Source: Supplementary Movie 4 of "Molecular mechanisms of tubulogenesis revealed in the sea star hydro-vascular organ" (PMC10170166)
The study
The authors use the transparent larva of the sea star Patiria miniata to study how hollow tubes form in an intact animal. Its hydro-vascular organ starts as two tubes, left and right, which grow from the tip of the developing gut towards the posterior of the larva. They combine live imaging, antibody staining, inhibitors and gene knockouts.

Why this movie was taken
It belongs to the basic description of the tube and its epithelial lining, before any perturbation. It is a live recording of the inside of the left tube of a larva, at a stage when the tubes are formed. No treatment or mutation is stated. The image is label-free DIC on an Olympus FV3000 confocal microscope, so grey levels are optical contrast, not a marker. Single panel; no structures are labelled in the frames. The clock reads min:sec, from 00:00 to 07:18 over 439 frames, about 1 s apart. Scale bar 5 µm.

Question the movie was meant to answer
What can be seen in the lumen and lining of the living tube, and does anything there move, where and how?

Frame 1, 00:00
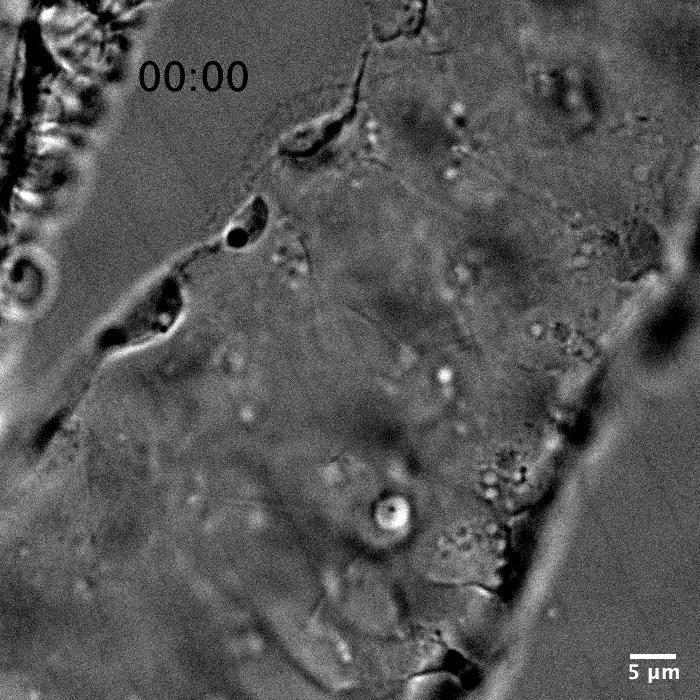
This is a hydro-vascular tube of a sea star larva, an epithelium enclosing a fluid-filled lumen. It grew out from the tip of the gut and is probably surrounded by the larval body cavity, the blastocoel. In echinoderms generally, coelomic lining cells are thin, joined near their lumen-facing surfaces, and often carry a single cilium that stirs the fluid; some have contractile filaments at their base. The recording asks whether this untreated tube shows such activity, from cilia, drifting particles, cell-shape change or organelle traffic.

The tube is open and its lining is already very flat. The wall cut edge-on is a string of cell bodies, one about 10 µm long, linked by bridges around a micron or less thick, with the swollen parts bulging mainly inward. They probably hold the nucleus and vesicles. The opposite wall lies some 40 µm away, and between them the focal plane probably grazes the lining face-on, where granule clusters and faint boundaries suggest flattened cells. A thicker epithelium outside the tube is probably gut or body wall.

A ring-like body about 4 µm across could be a free cell, a vesicle or a cell bulge. The faint threads could be cilia, cell edges or fibres, and one still frame cannot tell whether anything is beating.

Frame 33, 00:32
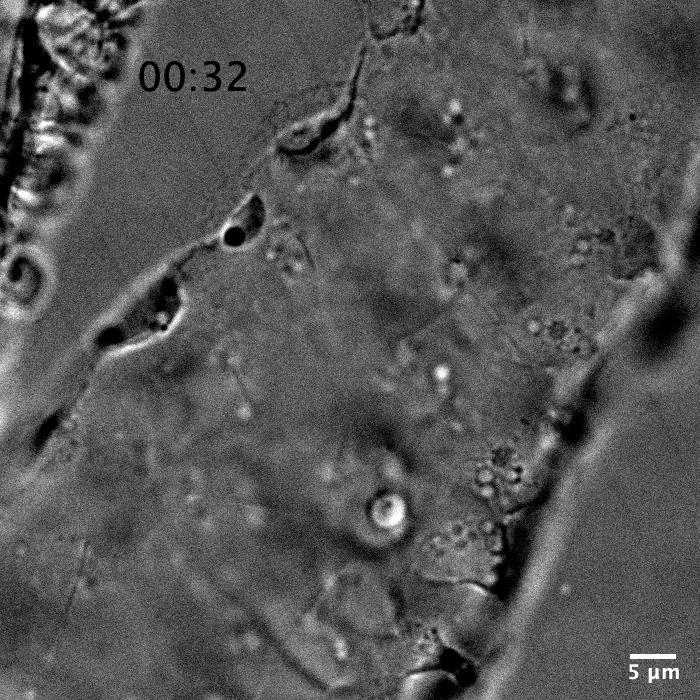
The lining now looks active, most likely through beating cilia. Fine threads roughly 10-20 µm long lie across the lumen at changing angles and places. In the upper lining, one keeps the same root beside a granule cluster but holds one slant until 00:16, and by 00:19 another about 20° steeper, which lasts to 00:30. At 00:16 a different thread stands beside the ring-like body before disappearing from that position. Fixed cell edges would not do this, so at least some threads are probably cilia of lining cells. At one frame per second neither beat frequency nor stroke direction can be read; presumably they stir the tube's fluid.

The epithelium itself holds its shape. Swollen cell bodies and thin bridges keep their arrangement, with no clear contraction, and the granule clusters only jostle slightly, as expected inside anchored cells. The ring-like body also stays beside the same neighbours, making a freely drifting cell less likely than an attached body or cell bulge. Outside the wall, a tiny particle moves about 3 µm, perhaps by slow flow or diffusion in the blastocoel.

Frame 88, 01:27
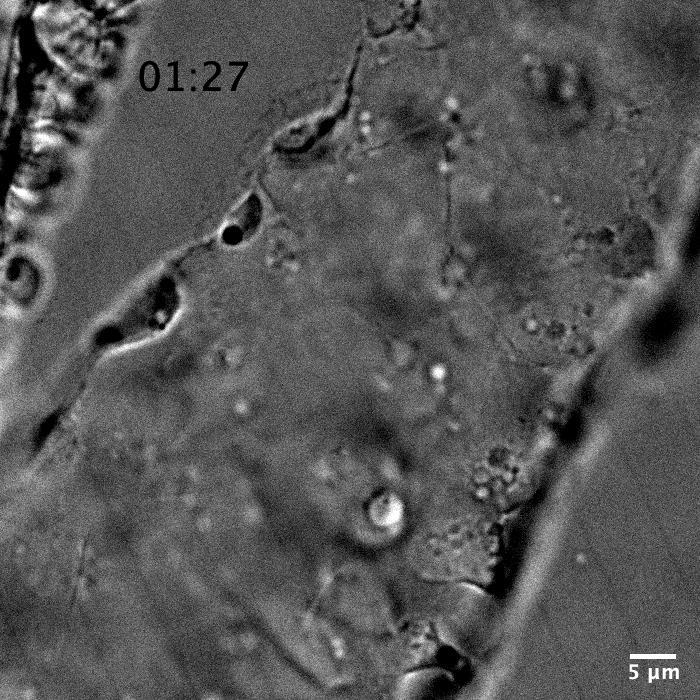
The lining's threads move intermittently: several hold a pose for many seconds between changes, which is more like cilia that pause or bend slowly than a layer beating continuously. The longest rest is a thread about 13 µm long that appears at 00:52, lies straight along the tube between the upper-lining and mid-lining granule clusters, and is still in the same pose at 01:27. It touches both clusters, so either cell could own it. The curved thread seen at 00:41 between the mid-lining cluster and the next cluster toward the ring-like body is shorter by 00:48 and lies only beside the latter, so it is probably a separate cilium. Another, beside the upper wall cell's granules, keeps its slant from 00:41 to 01:00 and then fades. Bases beside granules fit one cilium per cell, though long thin protrusions remain possible, and quick beats that return to the same pose would be missed. So the earlier idea of ongoing stirring needs caution.

By 01:18 a fine line also reaches past the small wall cell from the lower end of the wall cell above it, perhaps that neighbour's cilium coming into focus. The wall and ring-like body hold their positions, while vesicles in the granular cells near the opposite wall rearrange slightly within their cells.

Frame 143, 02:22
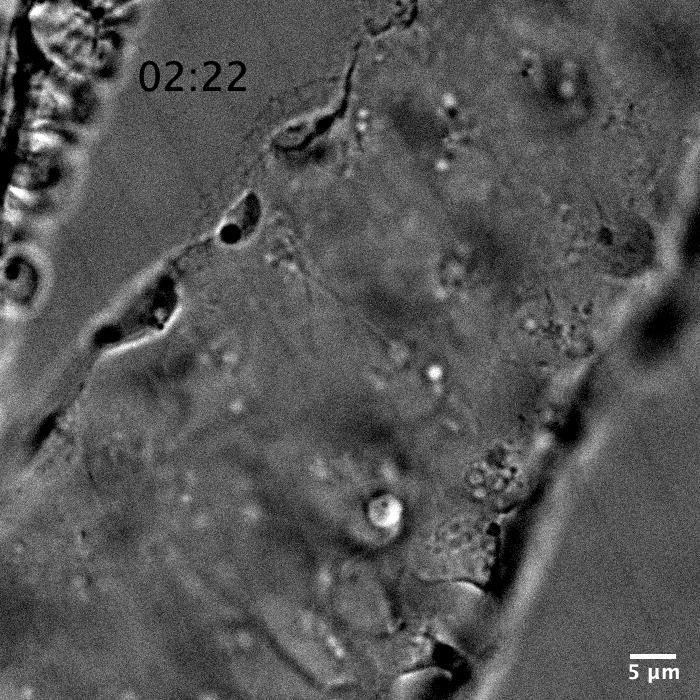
The cilia of neighbouring lining cells shift repeatedly while the cells beneath them stay put. The straight pose along the tube ends abruptly at 01:35. Within that second a thread fixed beside the upper-lining granules appears a few degrees away. It changes pose over about ten seconds and rests some 30° from the old line until 02:02. The upper-lining cell is therefore the likeliest owner of both poses, though the first could belong to the mid-lining cell. Beside the granular, flattened cell next to the small wall cell, a thread emerges at 01:45, is curved and steeper at 02:04, and by 02:22 slants about 13 µm across the lumen. Repeated origins like these strengthen the case for anchored cilia rather than drifting debris.

Around 01:45-01:54 several threads lie nearly parallel, oblique to the tube. Shared cell polarity or lumen flow could align them, though no tracked particle shows flow; faint stripes at a similar slant also cross the blastocoel and are only imaging interference. By 02:13 fewer are visible.

The line past the small cell's tip is gone by 01:36, making a stable cell edge unlikely. The thin wall shows no contraction, while granules only rearrange locally, probably through ordinary traffic or diffusion inside cells.

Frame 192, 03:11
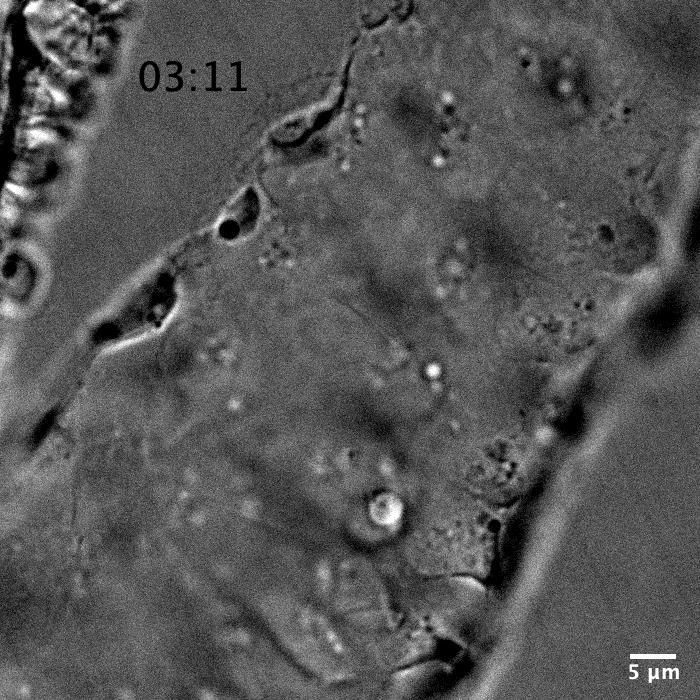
A lining cell seen edge-on now shows where its cilium probably emerges. From 02:30 a curved thread about 10 µm long runs into the lumen from the lower end of the wall cell above the small one, the same root as the line at 01:18. It keeps that root to 03:11, while its free part changes from a long arc passing the small cell's tip to a short bent stretch. That suggests slow bending or tilting out of focus, perhaps a cilium resting between beats, though a thin cell protrusion remains possible.

Near the opposite wall, a granular cell shows a similar thread, slanting at 02:46, nearly straight across the tube for about 13 µm at 03:03 and gone by 03:11. Such activity therefore occurs on both sides, without obvious synchrony. The wall and ring-like body hold position, and nothing is seen drifting along the lumen, so transport remains undemonstrated.

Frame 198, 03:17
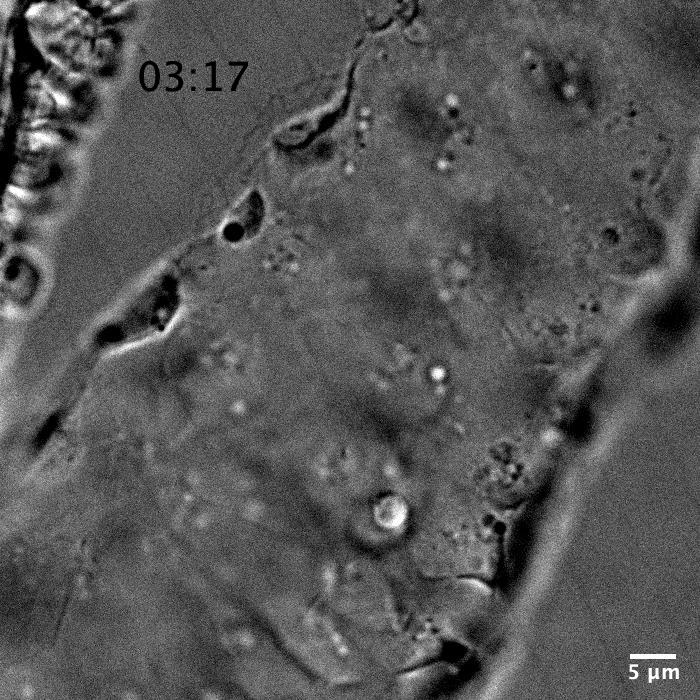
The cilia of the lining probably remain the fastest-moving structures, with poses changing within seconds. In the face-on lining near the lower end of the narrow wall, a thread about 10 µm long runs roughly vertically above a small granule cluster at 03:11. By 03:17 a thread of similar length slants away from the cluster's other side. One anchored cilium swinging over would explain this, but two neighbours moving in and out of focus could look the same, and I can't follow the swing itself. The curved thread rooted at the wall cell fades by 03:17, while another appears near the upper wall at 03:16 and is gone a second later. That brief visit shows some changes are faster than the long poses suggested.

The whole tube shifts together by about half a micron, including the ring-like body, so this is larval or stage drift rather than contraction. Small vesicles in the granular cells near the opposite wall change in visibility, which may be local traffic or the slightly altered focus.

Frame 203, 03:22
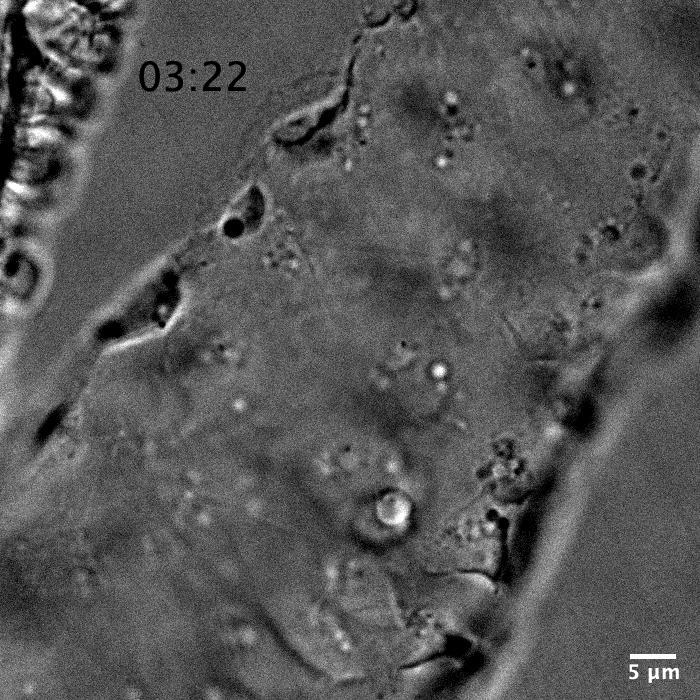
The lining's probable cilia keep changing pose on a scale of a second or two, again with no obvious synchrony. Beside the granular flattened cell next to the small wall cell, a thread about 10 µm long lies across the lumen at 03:19 and 03:20, then is gone at 03:21. Its end nearest the granules fits the cilium tracked earlier, but I cannot see the root. Near the opposite wall, a shorter slanting thread shows between two granular cells at 03:19-03:20, is lost at 03:21 and is back by 03:22. Returning to much the same place suggests an anchored cilium crossing the focal plane, not drifting debris. The swung-over thread near the lower end of the narrow wall has faded by 03:18.

The wall cells and ring-like body shift together by about 0.4 µm, without contraction. Dark vesicles sharpen in several separate cells, so a small focus change explains this better than organelle traffic.

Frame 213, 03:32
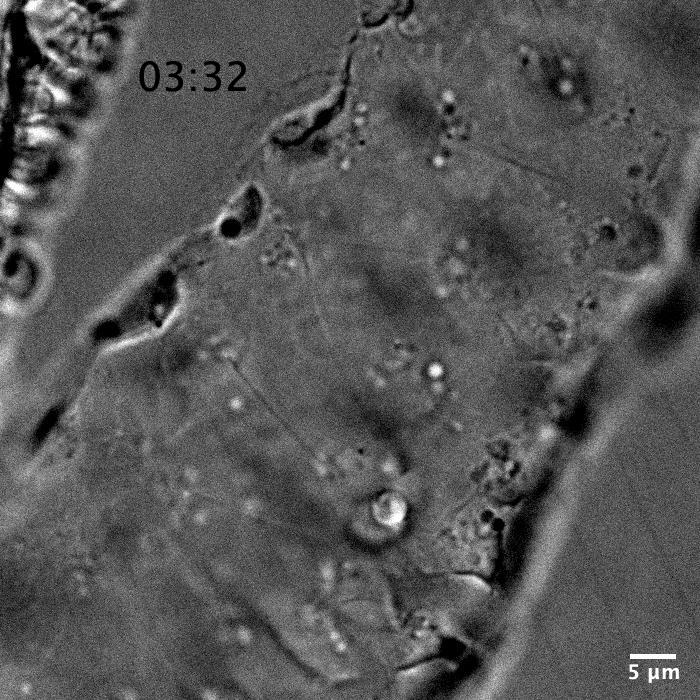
The granular flattened cell beside the small wall cell now has two probable cilia in view, behaving differently. One runs lengthwise down the tube from its granules, gently curved and about 12 µm long, and keeps much the same pose from 03:24 to 03:32. The other points straight across the lumen toward the mid-lining cluster and comes and goes between successive seconds, clear at 03:25 and 03:29, missing at 03:27 and faint at 03:32. Both show in several single frames, as at 03:25, 03:26 and 03:31, so one cilium swinging between two poses cannot explain them. The lengthwise one seems paused. The other flickers as a cilium would if it kept beating or tilting through the focal plane, and it may belong to a neighbour, since its root is uncertain.

Other cells behave differently again. In the upper lining, a thread of about 14 µm beside a granule cluster keeps nearly the same slant from about 03:25 to 03:32, while one of similar length appears by 03:32 beside a cluster near the longest wall cell. Active and resting phases thus seem to be set cell by cell. The epithelium does not contract, and nothing visibly travels along the lumen.

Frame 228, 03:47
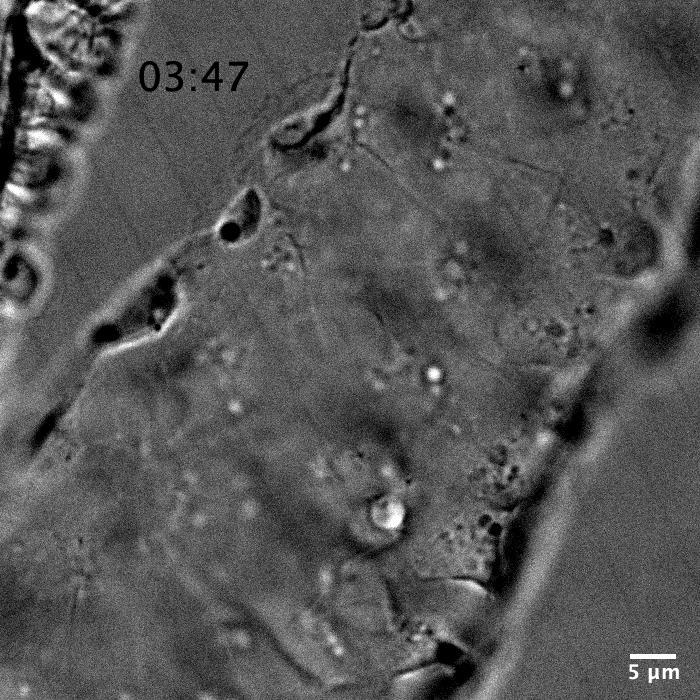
The lining's probable cilia keep returning to preferred poses, each on its own schedule, as expected if single anchored cilia are moved by their own cells rather than pushed together by a shared flow. Near the longest wall cell, the thread is lost by 03:34, reappears at 03:39 from about the same base and slightly steeper, and is gone by 03:42. Beside the granular flattened cell, a thread of about 14 µm points straight across the lumen at 03:37, is missing at 03:40, and then alternates almost every second, present at 03:42, 03:44 and 03:46 but not in between. The curved lengthwise thread from nearly the same place holds its pose throughout. One cilium thus looks active, perhaps beating faster than the frames can follow, while its neighbour rests.

The upper-lining thread meanwhile holds almost one slant for 15 s, fainter at the end. At 03:47 another, about 11 µm long, extends from granules beside the upper wall cell. The epithelium, granular cells and ring-like body stay in place, and lumen transport remains undemonstrated.

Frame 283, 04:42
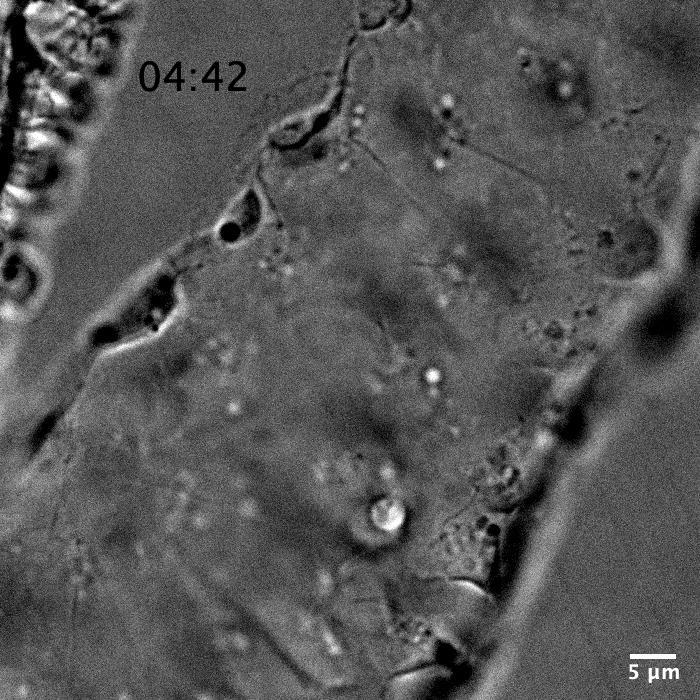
The lining's probable cilia keep returning from fixed bases, some resting for most of a minute while others flicker. Beside the granular flattened cell, the lengthwise thread stays in one pose until about 04:26, then slants further into the lumen. The thread pointing across for about 15 µm keeps appearing and vanishing, as at 04:05 and 04:24. Two cilia, one paused and one active, explain this best, though their exact roots remain unclear.

Two other threads show how long a rest can be: one from granules beside the upper wall cell is seen repeatedly on nearly the same line from 03:47 to 04:42, and a short one beside the cluster next to the mid-lining one, toward the ring-like body, holds throughout. By 04:42 the curved thread from the lower end of the upper wall cell is back along the path it took at 02:30-03:11, and the upper-lining thread again extends from its granule cluster. Near the opposite wall, a bent thread about 12 µm long at 03:56 is gone by 04:05.

The short slanting line between the two granular cells also comes and goes within seconds while both cells stay sharp, so a cilium is likelier than a fixed cell border. The epithelium and ring-like body hold position, without visible contraction or transport.

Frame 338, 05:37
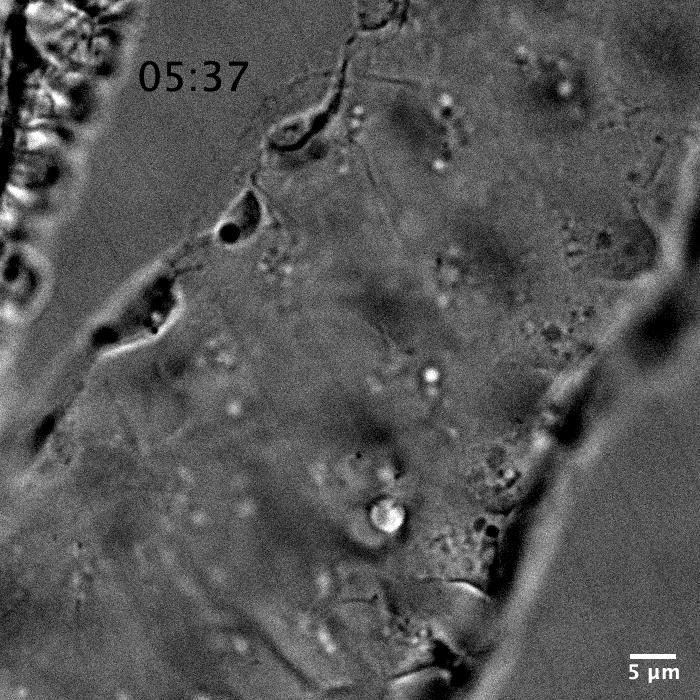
The probable cilium beside the upper wall cell now makes a slow, smooth change of posture about a fixed root. Until 05:16 it keeps the pose it held at 04:42. Between about 05:17 and 05:27 it turns through some 20° toward the tube's long axis, roughly 2° per second, and then holds the new pose to 05:37. The frames follow this turn second by second, so it is not just a set of quick strokes between rests. It is far slower than a ciliary stroke; sea urchin embryo monocilia beat about 10 times a second (PMC5589754). It could be gradual bending by the cilium's own motors or a resting cilium pushed by fluid.

Its neighbours do not follow. The upper-lining thread is gone by 05:37. A thread of about 9 µm beside granules near the longest wall cell is in view for about ten seconds from 05:12, and one reaches in from the thin wall above the upper wall cell from 05:32 to 05:37. This uneven timing argues against a shared flow moving them all.

The epithelium and ring-like body stay put. Near that body, a tiny dark granule vanishes and returns to much the same place, suggesting a held vesicle leaving focus rather than cargo in the lumen.

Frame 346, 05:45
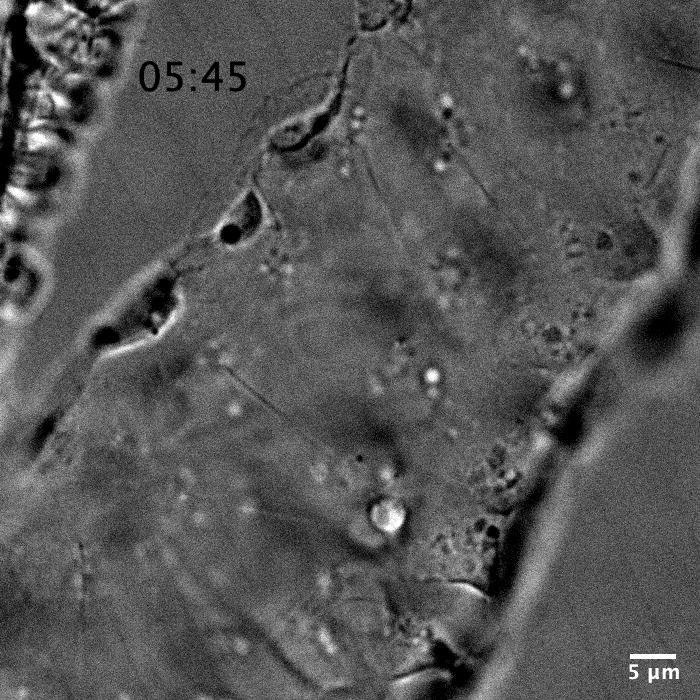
The lining's probable cilia keep changing one by one, with holds of several seconds beside much briefer visits. Near the longest wall cell, a thread emerges beside a granule cluster by 05:40 and still slants into the lumen for about 10 µm at 05:45. That is close to where one showed for some ten seconds from 05:12, so the same cilium has probably returned and paused. The thread from the thin wall above the upper wall cell lasts to 05:43 and has left by 05:44, while the upper-lining one is back by 05:42. The mid-lining cell's cilium makes the briefest visit: a stub beside its granules at 05:43, a thread reaching most of the way to the granular cell on the opposite wall at 05:44, and nothing a second later.

Several threads now point obliquely away from the narrow wall, which could reflect shared cell polarity, but their separate timing still fits independent control. By contrast, short fine processes at the upper end of the longest wall cell barely change, behaving more like cell edges or protrusions. The wall does not contract, and nothing visibly travels along the lumen.

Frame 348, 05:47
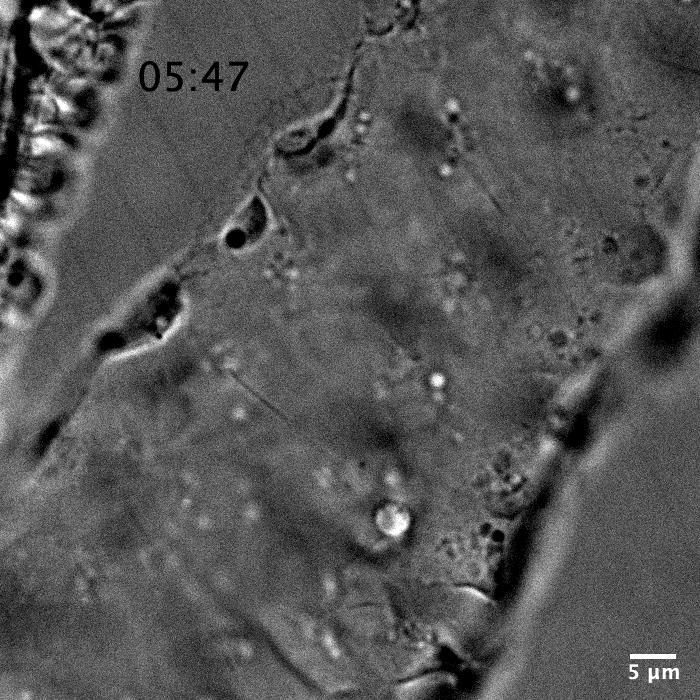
The probable cilium beside the upper wall cell leaves its pose within about a second. It still reaches some 10 µm into the lumen at 05:45, in the line it has kept since its slow turn, but is gone at 05:46 and 05:47, while its granule cluster stays. An abrupt stroke or tilt out of the focal plane would explain this, so the same cilium seems able to turn slowly and to move fast. A short thread in the face-on lining below the longest wall cell disappears in the same second, but one coincidence does not show coordination.

The upper-lining cilium and the one near the longest wall cell hold their slants throughout, which again suggests control cell by cell.

The tube and the neighbouring thick epithelium move together by roughly 0.7 µm, so this is larval or stage drift, not contraction. A slight accompanying focus change could help hide a thread, and the tiny granule near the ring-like body again fades and faintly returns in place. No transport along the lumen is visible.

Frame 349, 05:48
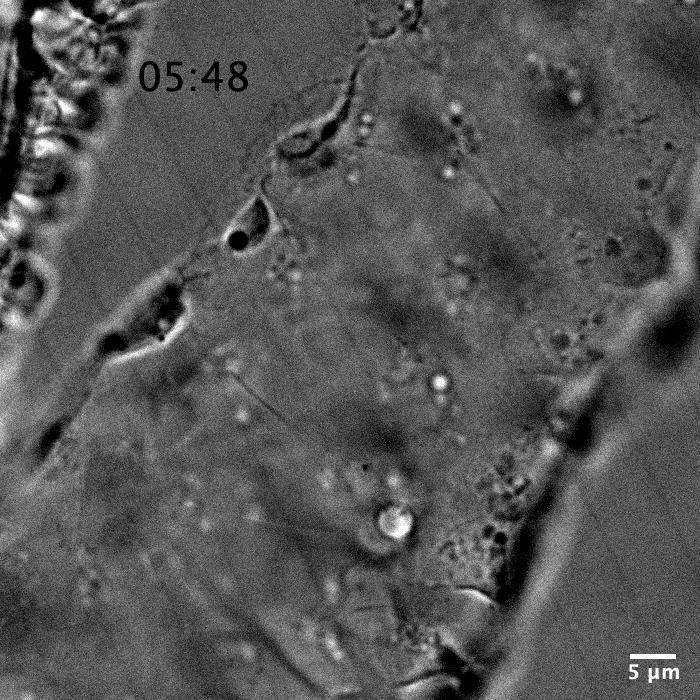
The lining's two clearest probable cilia stay in their resting poses. The one beside the longest wall cell and the one in the upper lining keep the same slant and roughly the same length from 05:47 to 05:48, so neither shows a stroke, although a quick beat that returned to the same pose would be missed. The cilium beside the upper wall cell does not clearly return to its earlier pose, so its departure at 05:46 was more than a one-frame flicker.

The short processes at the upper end of the longest wall cell also keep their arrangement, with one slightly sharper, which still suits cell edges or small protrusions better than cilia.

The wall cells, granule clusters and ring-like body all move together by about 0.4 µm while the wall cells keep their shapes, so this is continuing drift, not contraction. The tiny granule near the ring-like body darkens again beside the same neighbours, supporting a held vesicle passing through focus. No transport along the lumen is visible.

